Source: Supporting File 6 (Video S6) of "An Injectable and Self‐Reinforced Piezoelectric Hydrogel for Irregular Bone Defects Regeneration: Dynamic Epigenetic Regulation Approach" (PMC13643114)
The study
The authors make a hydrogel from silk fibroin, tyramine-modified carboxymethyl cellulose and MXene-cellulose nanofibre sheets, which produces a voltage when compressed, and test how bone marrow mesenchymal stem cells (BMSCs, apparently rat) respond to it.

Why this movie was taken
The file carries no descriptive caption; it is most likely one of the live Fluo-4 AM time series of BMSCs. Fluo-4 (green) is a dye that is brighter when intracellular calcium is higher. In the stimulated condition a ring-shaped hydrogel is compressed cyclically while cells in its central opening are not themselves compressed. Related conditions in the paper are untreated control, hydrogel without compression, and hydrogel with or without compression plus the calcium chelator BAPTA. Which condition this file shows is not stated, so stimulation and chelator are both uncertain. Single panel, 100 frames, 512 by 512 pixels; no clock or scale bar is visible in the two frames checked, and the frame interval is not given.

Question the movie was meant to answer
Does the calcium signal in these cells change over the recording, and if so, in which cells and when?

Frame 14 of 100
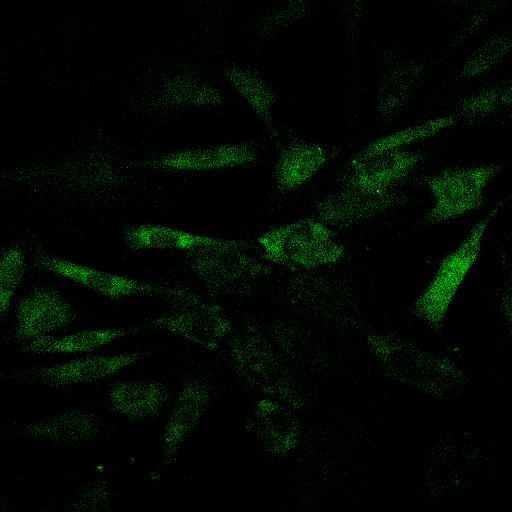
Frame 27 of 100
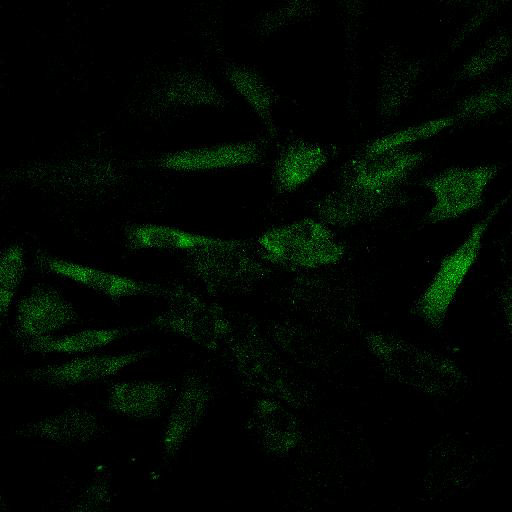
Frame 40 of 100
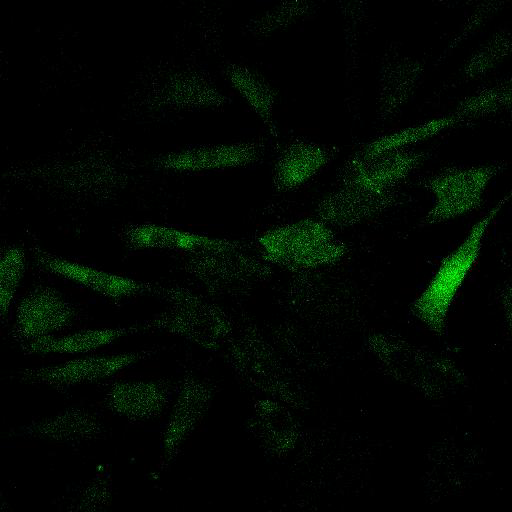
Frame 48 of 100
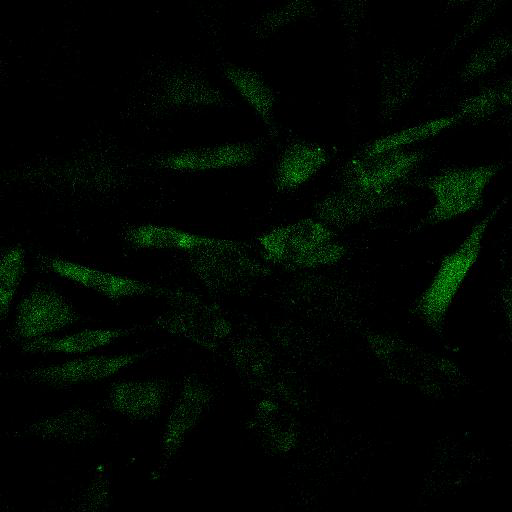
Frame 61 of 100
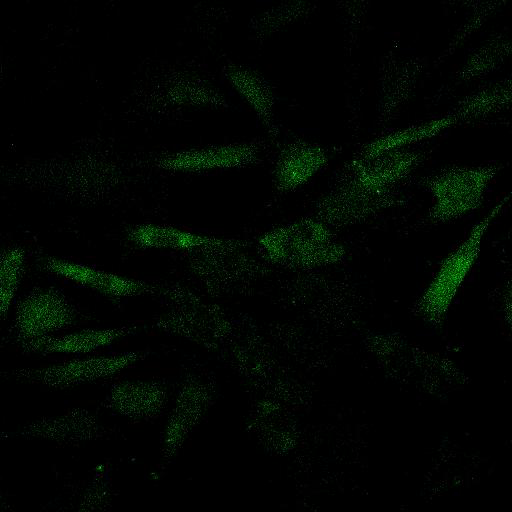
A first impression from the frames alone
One spindle seems to use two calcium initiation sites, and process signals often fail to invade the body. Seen: Fluo-4 rises first in the thin process near frame 6 and later toward the far end of the body. At 19 the process flashes alone. At 40-41 the end away from the process rises most. At 76-78 the process rises again, with only a weak follow-on in the adjoining body. Known: IP3-receptor clusters can give local puffs that become waves only above a threshold, and a thin process has a high surface-to-volume ratio, so entry there gives a larger signal. Inference: the process may act as a semi-independent signalling compartment, with body invasion depending on store filling or local IP3. Compartmentalised signalling of this kind is not part of the study's bulk readout.

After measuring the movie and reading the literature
Calcium flashes in a cell's arm often fade
In one spindle-shaped bone marrow stem cell, two of four clear calcium events stayed in a thin arm and the adjoining shoulder, while the other two reached the whole cell; no other cell measured in this movie did this.

Is calcium in this stem cell's thin arm separate from calcium in its body? First, the limits: mechanism cannot be tested here, the file's condition is not labelled, and the paper's figures of this experiment could not be opened. What follows concerns one cell and four clear events.

The signals are real. Process width and position stay fixed in the flashes, drift is below a quarter pixel and the neighbour stays flat. In 2 of 4 events, frames 19 and 75-82, the rise fills the process and shoulder and fades before most of the body. So the first reader's 'failure to invade' holds, although at frame 19 the shoulder brightens too. In the other 2 of 4, frames 4-8 and 28-45, the whole cell rises.

The process is not a proven starter every time. It clearly precedes the body in 1 of 3 timed events, at frame 28.3 against 29.0. At frames 4-8 process, shoulder and body tie; at 75 it precedes the shoulder but the body is too weak to time.

The 'second initiation site' at the far end is not supported: the far end starts last in both whole-cell events. The late swell is largest in mid body, over a nucleus-like oval, from about frame 35, and reaches the far end about 37. An independent mid-body site, amplification, or nuclear dye response all remain possible. Against my preferred account of signals fading with distance, the event with a smaller process rise than frame 19 has the largest body rise, and in the first event the absolute rise is greatest in the shoulder, not the process.

The pattern is rare. In the movie's other four active cells, 6 of 6 strong events reached the whole axis. In Video S3, 13 of 17 did nearly so, and the rest seem to be neighbours entering the line. The remaining three Fluo-4 movies are almost silent. A second spindle that looked similar at frames 25-27 in fact rose along its length. These counts also weaken the idea that an added chelator confines the signals.

The text I read reports only field intensity. Signals that start in processes and fail to reach the body are described in astrocytes (PMC11089000), and local rises that spread along the cell in human MSCs (PMC4203723). What is left is a single new example, perhaps even a neighbour's process touching this cell. A kymograph with a calcium-insensitive co-dye, a wider field, and IP3-receptor or entry block would settle it.

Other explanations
1. Strip is another cell's process touching or overlapping the spindle, about 15%. For: leaves the frame; independent flashes. Against: continuous grading into the shoulder and E3 order.
2. Added chelator localises the signals, lowered to about 15% as a contributor. For: if files follow group order this would be compression+BAPTA (inference; unlabelled), and it is less active than S3. Against: 6 of 6 strong events in the other four active cells reach the whole axis, so a field-wide localising effect is not seen.
3. Independent mid-body site for E3's second phase, about 30%; not separable from amplification of the earlier spread or from nuclear Fluo-4 response (nucleus-like oval).
4. Independent far-end site, about 8%. For: weak far rise at 11-14 and far edge peaking at 39. Against: far lags in both whole-cell events.
5. Focus, motion or bleaching, under 3%: width, position and neighbour unchanged.
6. Shared trigger with cell (400,85), about 10%: r=0.57, circular-shift p=0.012, not significant after nine comparisons; cell (460,40) p=0.035 likewise; (400,85) is silent at 19 and 29.

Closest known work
Nearest: PMC11089000 (opened): astrocyte signals starting in distal processes sometimes 'decayed and failed to activate the cell body', with conditional spread. Same behaviour; differs in cell type and in vivo setting, with many cells.
PMC4203723 (opened, passages): human MSCs, local Ca2+ rise near a stretching probe spreads to the distal cell, said to resemble spontaneous oscillations. Same cell type and spread; no failed spread from a process in the passages read.
PMC4337650, PMC3203865, PMC12369127 (opened, passages): force-evoked MSC, HUVEC and MSC oscillation work; no process-to-body failure found.
PMC5702060: abstract only, puffs at fixed sites.
Left as new: a single rat-BMSC example, under an unknown condition.

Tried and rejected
- Drift, focus, width, bleaching, saturation: rejected as causes.
- Far end as first site: 0 of 2 whole-cell events.
- Repeat in a second spindle, frames 25-27: my earlier reading as end-first and decaying is narrowed. It starts at one end but reaches 6/6, so it is not a failed invasion.
- Chelator as the reason for locality: weakened by 6 of 6 whole-axis events in other cells.
- Field trigger: two coincidences only.
- All-or-none threshold against passive decay: not separable with four events.
- Speed: no scale or clock.
- Detector on quiet cells gives occasional blips, up to 0.36 in this movie (quiet left cell); threshold is not noise-free.

